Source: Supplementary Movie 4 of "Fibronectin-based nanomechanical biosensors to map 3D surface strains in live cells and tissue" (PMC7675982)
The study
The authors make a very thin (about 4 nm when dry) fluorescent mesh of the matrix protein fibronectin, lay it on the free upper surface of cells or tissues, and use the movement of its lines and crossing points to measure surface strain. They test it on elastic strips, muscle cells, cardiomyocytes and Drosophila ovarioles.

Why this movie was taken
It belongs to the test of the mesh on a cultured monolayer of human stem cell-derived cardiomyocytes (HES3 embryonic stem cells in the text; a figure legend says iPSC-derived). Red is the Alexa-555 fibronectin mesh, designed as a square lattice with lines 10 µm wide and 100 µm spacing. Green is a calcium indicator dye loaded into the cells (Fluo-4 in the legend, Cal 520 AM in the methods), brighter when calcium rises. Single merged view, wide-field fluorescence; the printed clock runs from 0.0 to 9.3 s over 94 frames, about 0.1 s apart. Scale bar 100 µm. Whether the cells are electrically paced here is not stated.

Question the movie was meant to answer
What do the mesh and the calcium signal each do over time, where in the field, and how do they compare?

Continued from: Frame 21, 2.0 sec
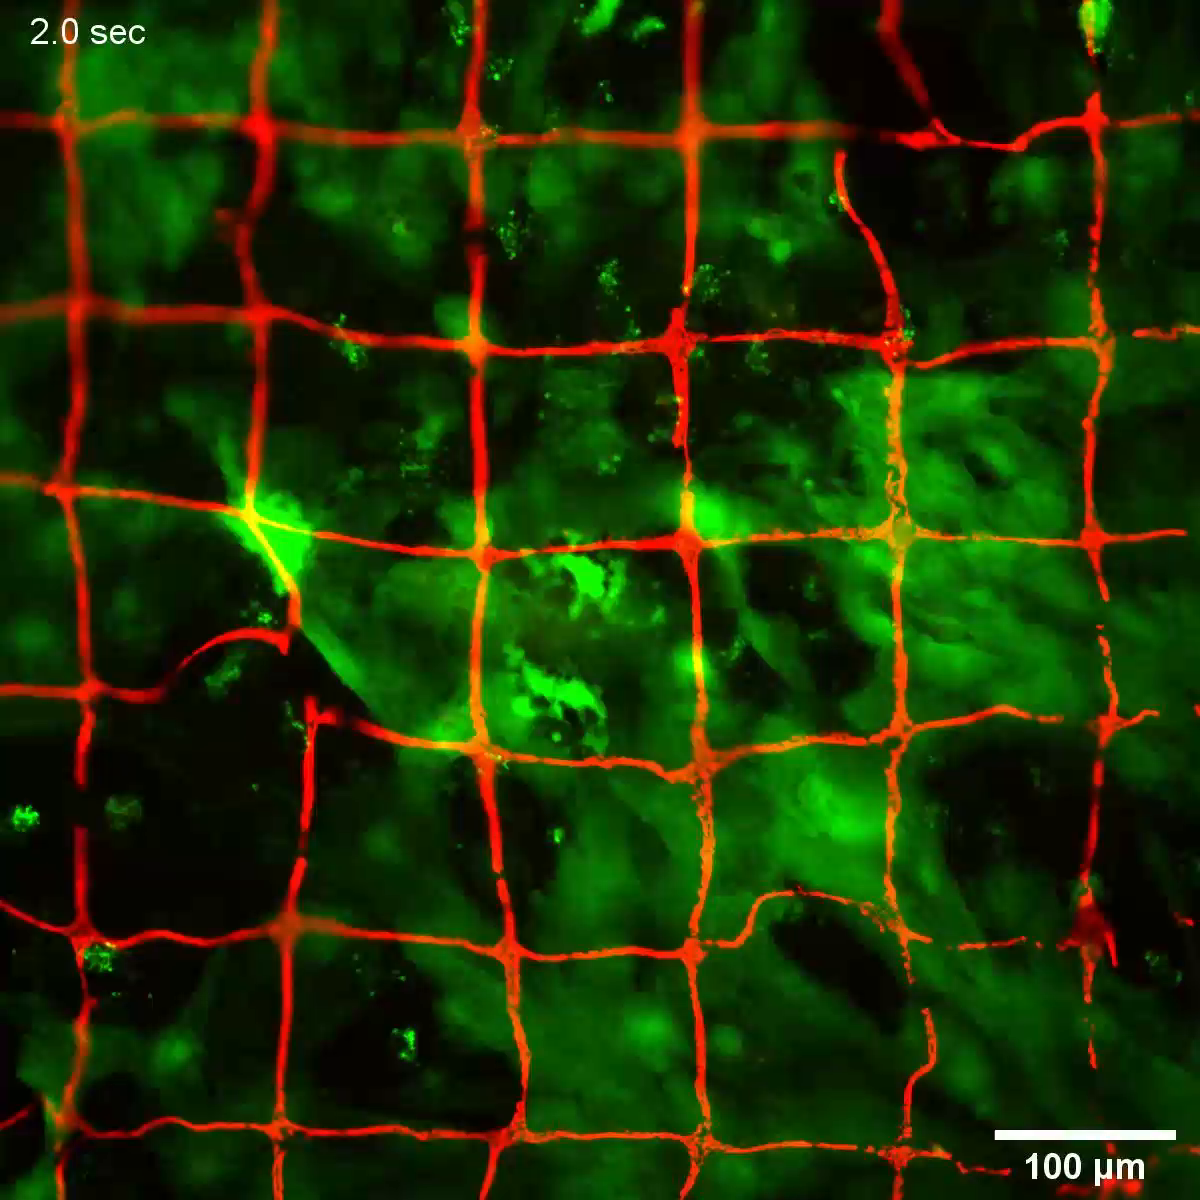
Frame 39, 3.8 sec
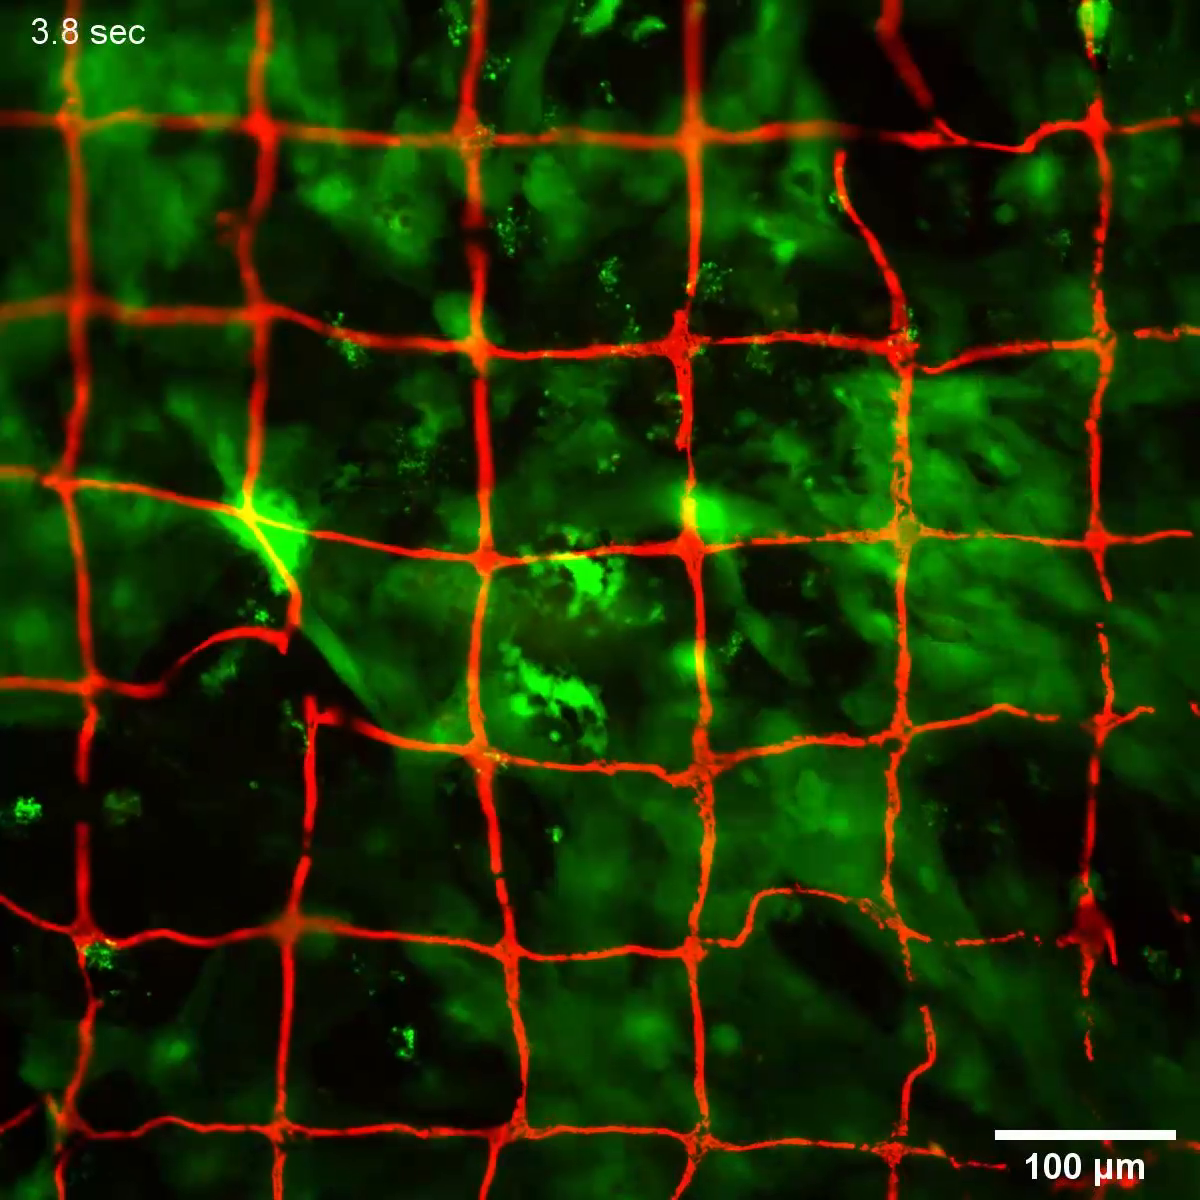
The sheet is still beating at the same pace, and this frame catches it late in relaxation. The latest upstroke comes at 3.4 s, 1.4 s after the one at 2.0 s, fitting two cycles of about 0.66 s. The indicator below and to the right of the intense clumps is back near its minimum, and debris on the central cells retains only about a fifth of its shift. The central mesh crossings still sit about 4 µm from rest, but the mesh record trails the calcium record, so this exaggerates how far shortening outlasts calcium.

Calcium timing differs by region, and this beat shows why. The lower group is already bright at 3.4 s, while the upper-left and left-hand cells stay at baseline until 3.5 s. They then fade correspondingly later, so at 3.8 s they are the brighter ones, the reverse of 2.0 s. Onset and decline are both shifted by about 0.1 s, so the upper and left-hand cells fire later rather than clearing calcium more slowly. A lag that long across about half a millimetre is slow for coupled myocardium and suggests poor coupling on the way.

The left-hand crossings have again moved up about 3–4 µm while the centre is still displaced, and the mesh segment above them is shortened. That is where calcium rises last, so these late-firing cells probably pull the crossings up.

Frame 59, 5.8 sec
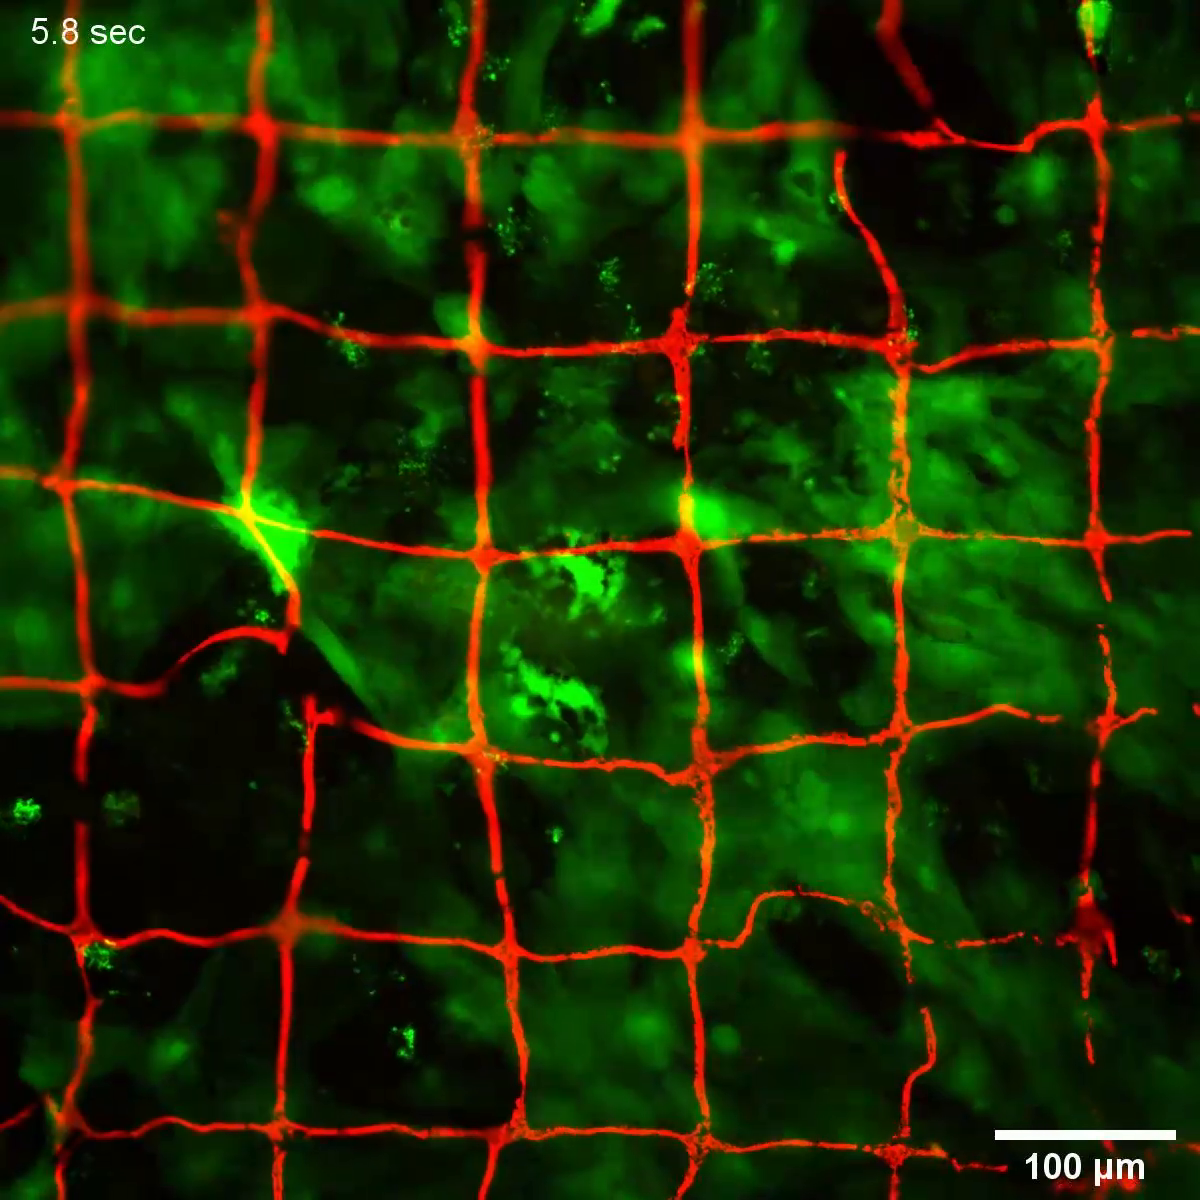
The sheet keeps the same rhythm and tissue state, and at 5.8 s it is again late in relaxation, three beats after the last view. Calcium rises again at 5.4 s, 2.0 s after the upstroke at 3.4 s, which fits three cycles of about 0.67 s. Pacing and a steady pacemaker focus both remain possible.

The central cells are near rest at 5.2–5.3 s. At 5.4 s the group below and to the right of the intense clumps is bright, and both the debris on the central cells and the mesh above them are more than halfway through their shift. In the early beats the mesh trailed that debris clearly; now the two nearly coincide. The calcium and mesh records are therefore sliding past each other in time, and the changing lead of calcium over mesh is not a change in excitation–contraction coupling. The cells hold most of their shortening through 5.6 s while the indicator dims, then recoil.

The upper-left and left-hand cells are still at baseline at 5.4 s and bright at 5.5 s, confirming later activation there. Calcium at 5.8 s is almost identical to 3.8 s, yet the central crossings lie about 2 µm closer to rest, as that slide predicts. The mesh shows no new breaks, so beating has caused no detectable slip or rundown.

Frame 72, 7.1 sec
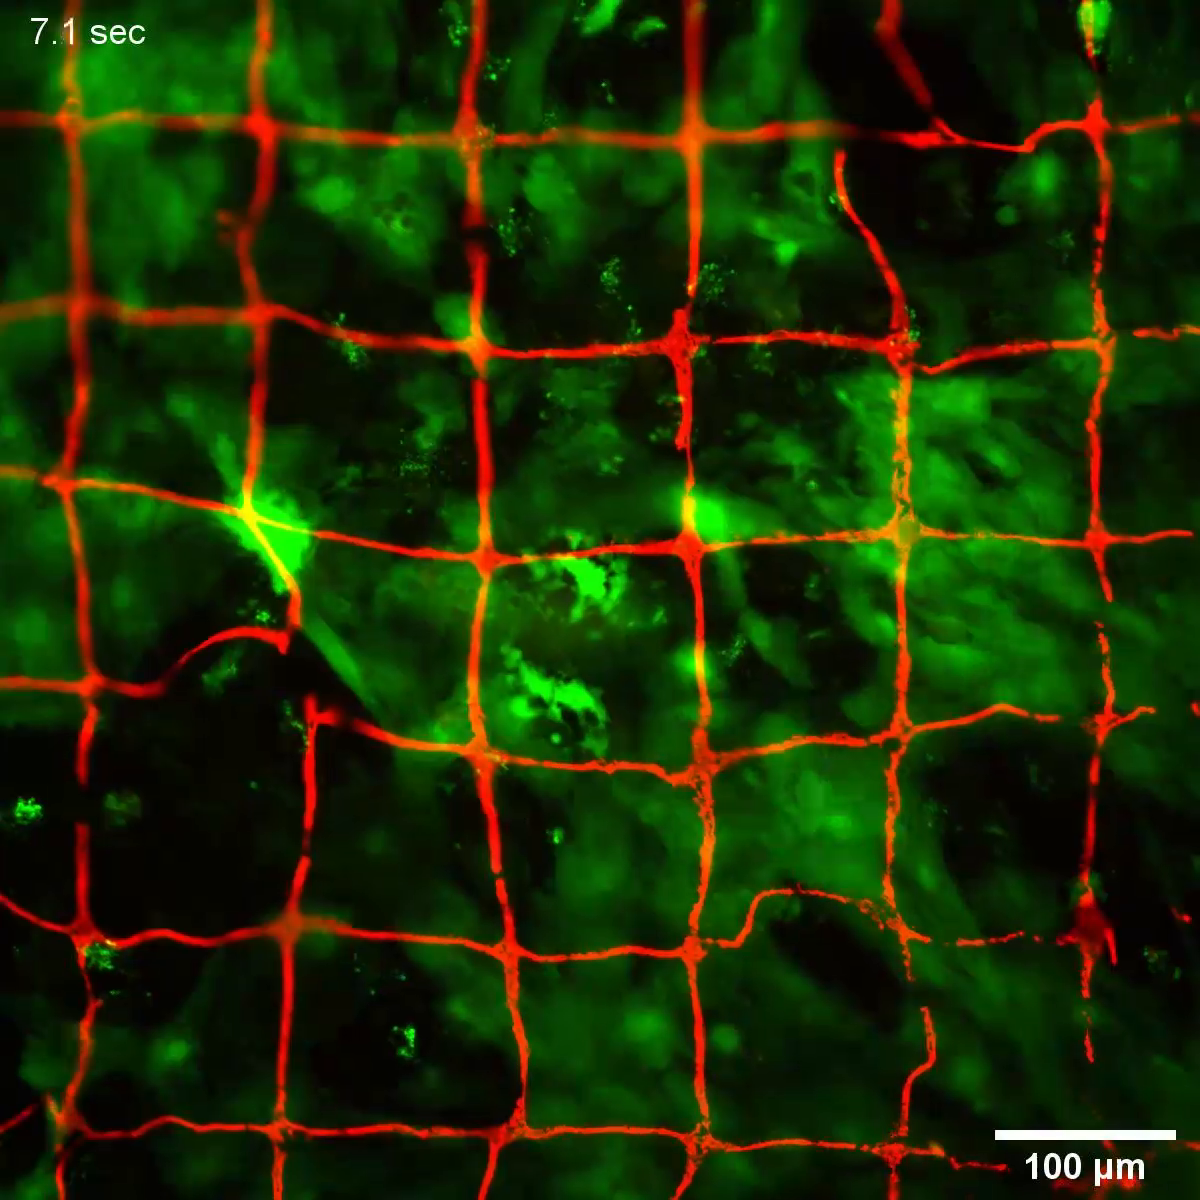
The sheet keeps beating without change in rhythm or resting shape. Calcium rises again at 6.7 s, so ten cycles since the first upstroke average about 0.66–0.67 s, or roughly 90 beats per minute. Such steadiness still fits either pacing or a stable pacemaker focus.

This beat repeats the regional order. At 6.7 s the lower group is bright, the right-hand cells are part-way up, and the upper-left and left-hand cells are still at baseline; these brighten by 6.8 s. Debris on the central cells is then nearly halfway through its shift and the mesh about a quarter of the way. By 6.8 s the crossings lie roughly 8 µm from rest toward the lower right, and at 7.1 s they are recoiling, after the indicator has dimmed. Within the calcium channel, where debris and indicator were captured together, the lower group rises first and the central cells move just after.

Central crossings now lie 1–2 µm further into contraction than at 5.8 s, as expected from a slightly earlier point in the beat. The left side matches within about 1 µm, again displaced upward as the late-firing cells shorten. There are no new mesh breaks, so the cells show no detectable fatigue or mesh slip.

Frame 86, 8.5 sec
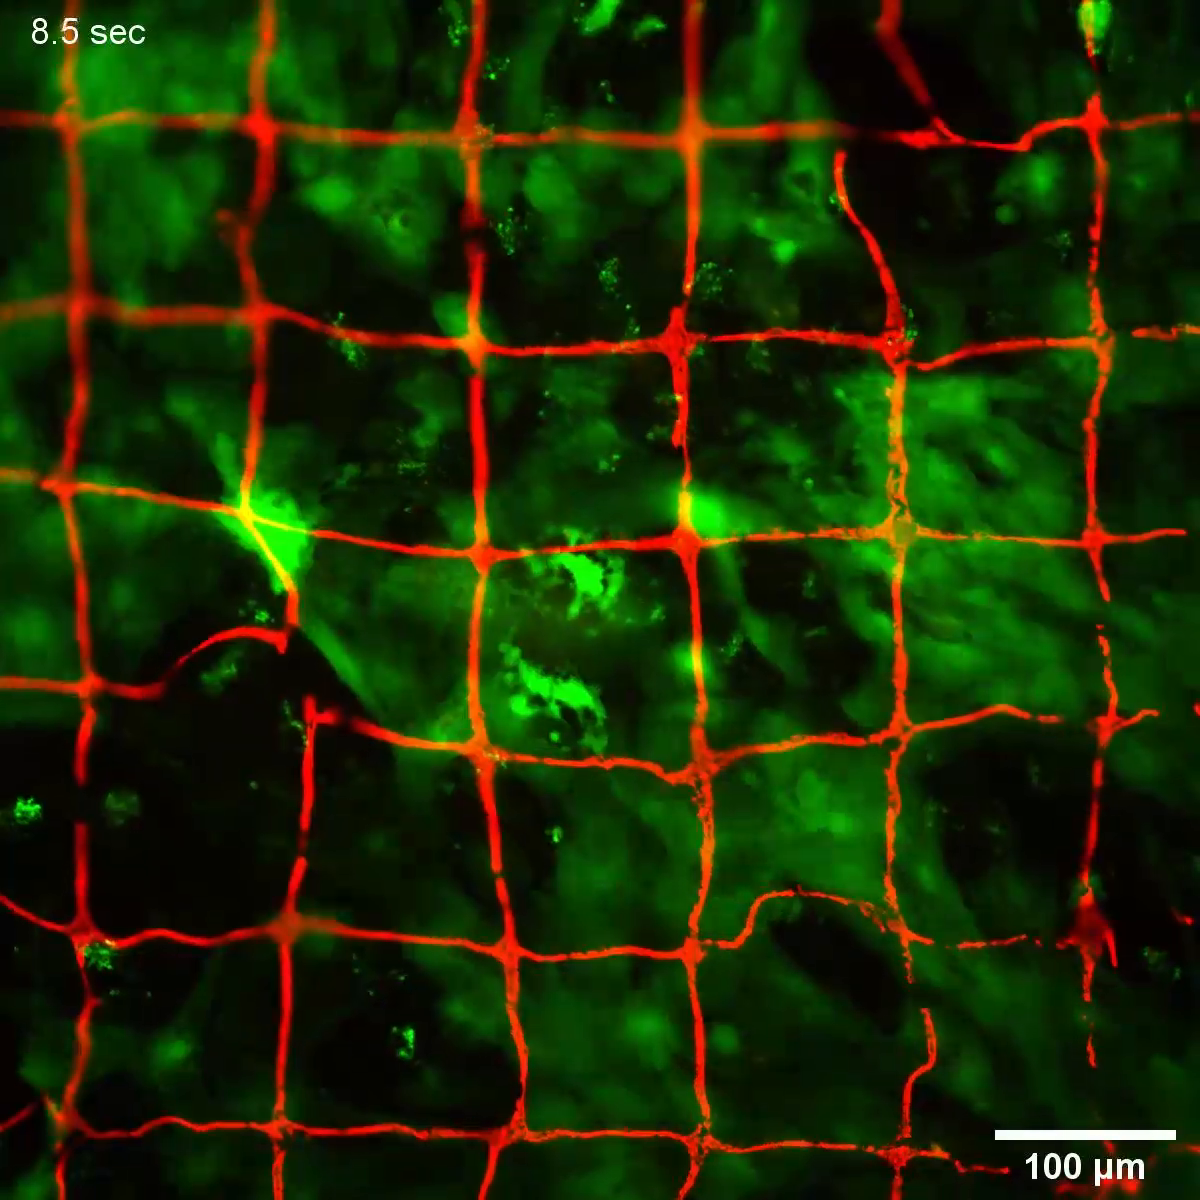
The sheet is still beating at the same pace and is caught about 0.5 s into its beat, further into relaxation than at 7.1 s. Calcium begins to rise at 8.0 s in the group below and to the right of the intense clumps, so twelve cycles since the first upstroke still average about 0.67 s. The right-hand cells follow by 8.1 s, but the upper-left and left-hand cells stay at baseline until 8.2 s, again firing last.

At 8.0 s debris on the central cells has not moved, yet the mesh above it is already about 2 µm from rest, reaching nearly 8 µm by 8.1 s. Mesh motion ahead of the cells beneath it cannot be physiological; it shows that the mesh record has now overtaken the calcium record. In the calcium channel itself the order is unchanged, with calcium first, then movement, and shortening held to about 8.4 s as the indicator falls.

The central crossings now lie about 3 µm closer to rest than at 7.1 s and are essentially relaxed. The lower-right crossings have moved about 1–3 µm the other way, so the cells between relengthen from both sides. The outer left crossings are still about 2 µm above rest, consistent with their later shortening. No new breaks appear; peak indicator brightness is only a few percent below the first beats, probably bleaching rather than rundown.

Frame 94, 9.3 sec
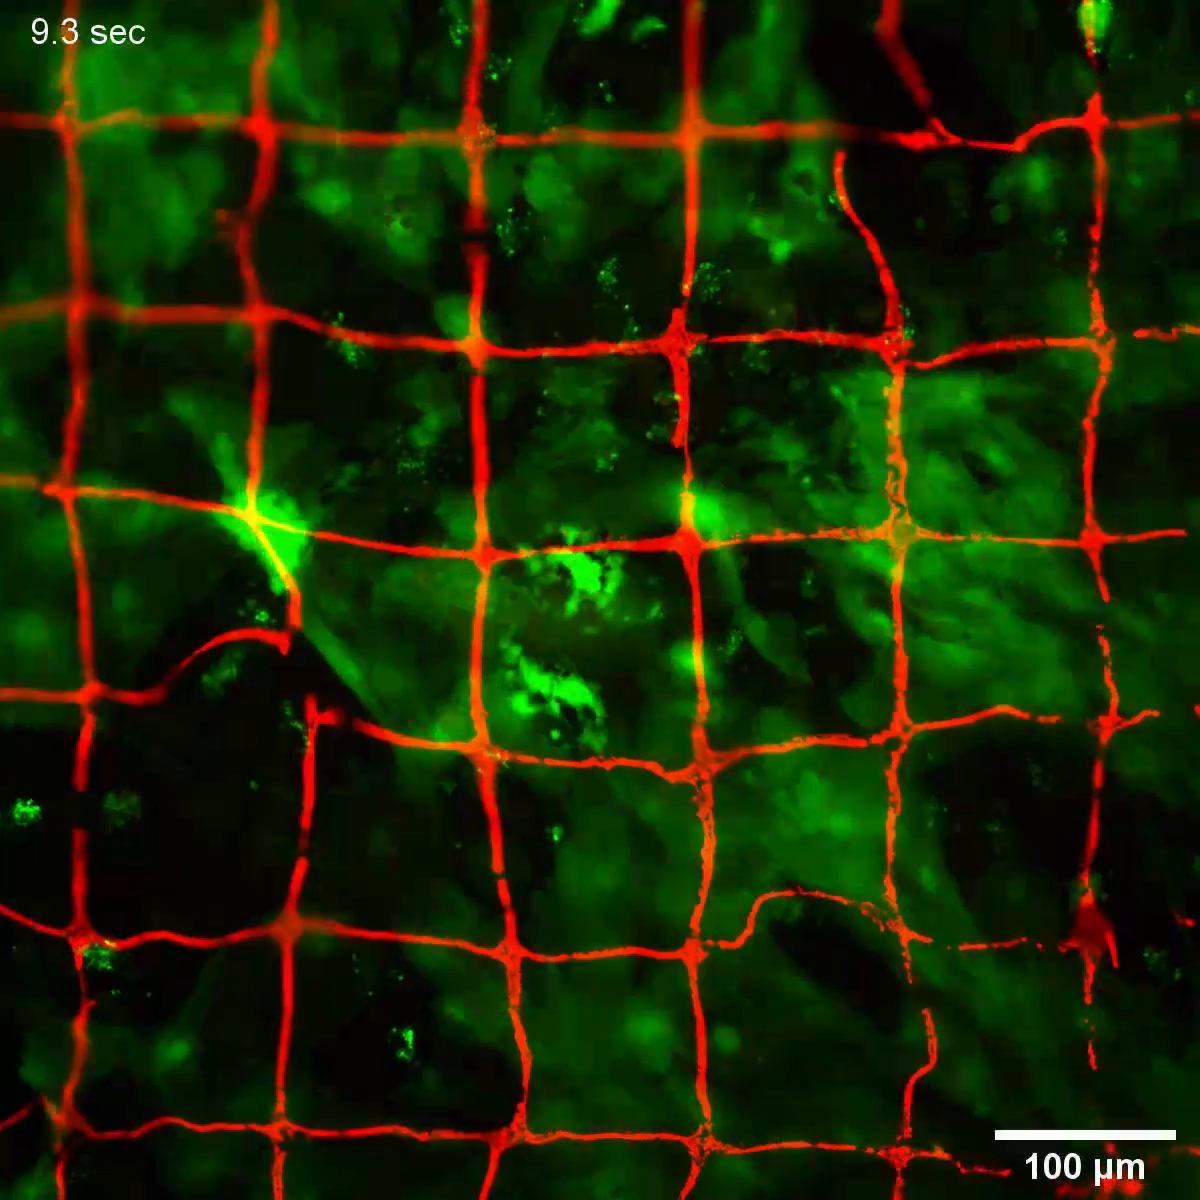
The sheet has completed another beat, and the calcium record ends close to rest. Calcium is low at 8.6 s, well up in the lower group at 8.7 s and high at 8.8 s in the right-hand and lower cells, with the upper-left and left-hand cells complete only by 8.9 s. This keeps to the roughly 0.67 s cycle and to the same spatial order. The central mesh crossings are already about 5 µm displaced at 8.7 s, when debris on the cells beneath has moved only about 1 µm; the mesh record now runs about 0.06 s ahead. The mesh holds most of its shortening to about 9.0 s and has recoiled by 9.2 s.

The central crossings now lie within about 1–2 µm of their 8.5 s positions, whereas the left-hand crossings have moved about 2–4 µm, mainly down or toward the centre. The upper of the outer left crossings has only returned to rest, but the lower one is about 2 µm beyond it, as at the start of earlier beats. The mesh record has therefore probably just entered the next contraction, in which the early-firing tissue pulls the left side first; the absence of a new calcium rise reflects the offset between records.

With no new mesh breaks or visible rundown, strain remained cyclic and recoverable to the end. Whether the sheet was paced remains unresolved.

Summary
This cardiomyocyte sheet beats as a coupled but electrically and mechanically uneven tissue. In cardiomyocytes generally, excitation releases calcium, crossbridges then build force, and cells relax as calcium is cleared. Here every beat follows the same course. Calcium rises first in the lower tissue, about 0.04 s later on the right, and about 0.11 s later in the upper-left and left-hand cells. Each transient lasts about 0.37–0.40 s at half height. The central tissue shortens toward the lower right by about 8 µm, holds, and recoils within about 0.5 s. Mesh spacing shortens by 5–6% between right-hand and lower-right crossings, while upper-central spans lengthen by 2–3%; the upper-left cells shorten by up to 4%, but later. The 14 beats have similar excursions (8.1–8.5 µm at centre), about 90 per minute. The mesh returns to within 0.5 µm of its resting shape, without new breaks, slip or rundown; peak calcium signal falls only about 4%, probably from bleaching. Pacing and a stable pacemaker focus both remain possible.

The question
Partly answered. Mesh and calcium show nearly the same rhythm and reproducible spatial patterns, but their relative timing cannot be read from the merge. The mesh repeats every 0.660 s, whereas calcium and the debris riding on the cells, in the same channel, repeat every 0.669 s. The mesh trails that debris by about 0.06 s at the start, coincides near 5.5–6.5 s, and leads by about 0.06 s at the end. The two channels were therefore probably recorded separately, or with unequal frame intervals. Within the calcium channel, movement of the debris follows local calcium by about 0.03–0.04 s near the intense clumps, and shortening slightly outlasts the transient; this averages 14 beats sampled at 0.1 s, so it is approximate. By location, central crossings move most, the bottom moves 1–4 µm, and lower-right crossings move opposite to the centre, so tissue converges on the right-hand cells. Calcium brightness does not predict local strain. Because neighbours pull on each cell, displacement alone cannot separate active shortening from passive stretch, and bent or broken mesh weakens local readings.

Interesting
First, calcium activation is slow and stepped. The upper-left and left-hand cells rise about 0.11 s after the lower tissue, with transients of similar length, so they fire later rather than clear calcium more slowly. Across about 0.5 mm this is near 5 mm/s, far below the roughly 10 cm/s reported for young human stem cell-derived cardiomyocyte monolayers (PMC13349655). Most of the lag is an abrupt step of about 0.1 s at the left, near the spindle-shaped cell and the dark gap, which suggests weak coupling or a detour there. I am confident of the order, less of the cause. Fast voltage imaging with connexin 43 staining would test it.

Second, this order probably explains much of the uneven strain. Debris in the upper centre moves before calcium rises there, so those cells are pulled before they fire. Left-hand crossings are first drawn toward the early tissue, then pulled upward past rest as the segment above them shortens, where calcium comes last. In other such sheets, excitation also sweeps one way while contraction starts at several sites (PMC7511828). A contraction outside the field could contribute; a wider view, or laser cutting between regions, would separate them.

Third, the spindle-shaped cell's body looks constant because much of it is saturated. The tapering process beside it flashes with its neighbours, so if that belongs to the same cell it is coupled. Lower exposure and troponin T staining would settle this.

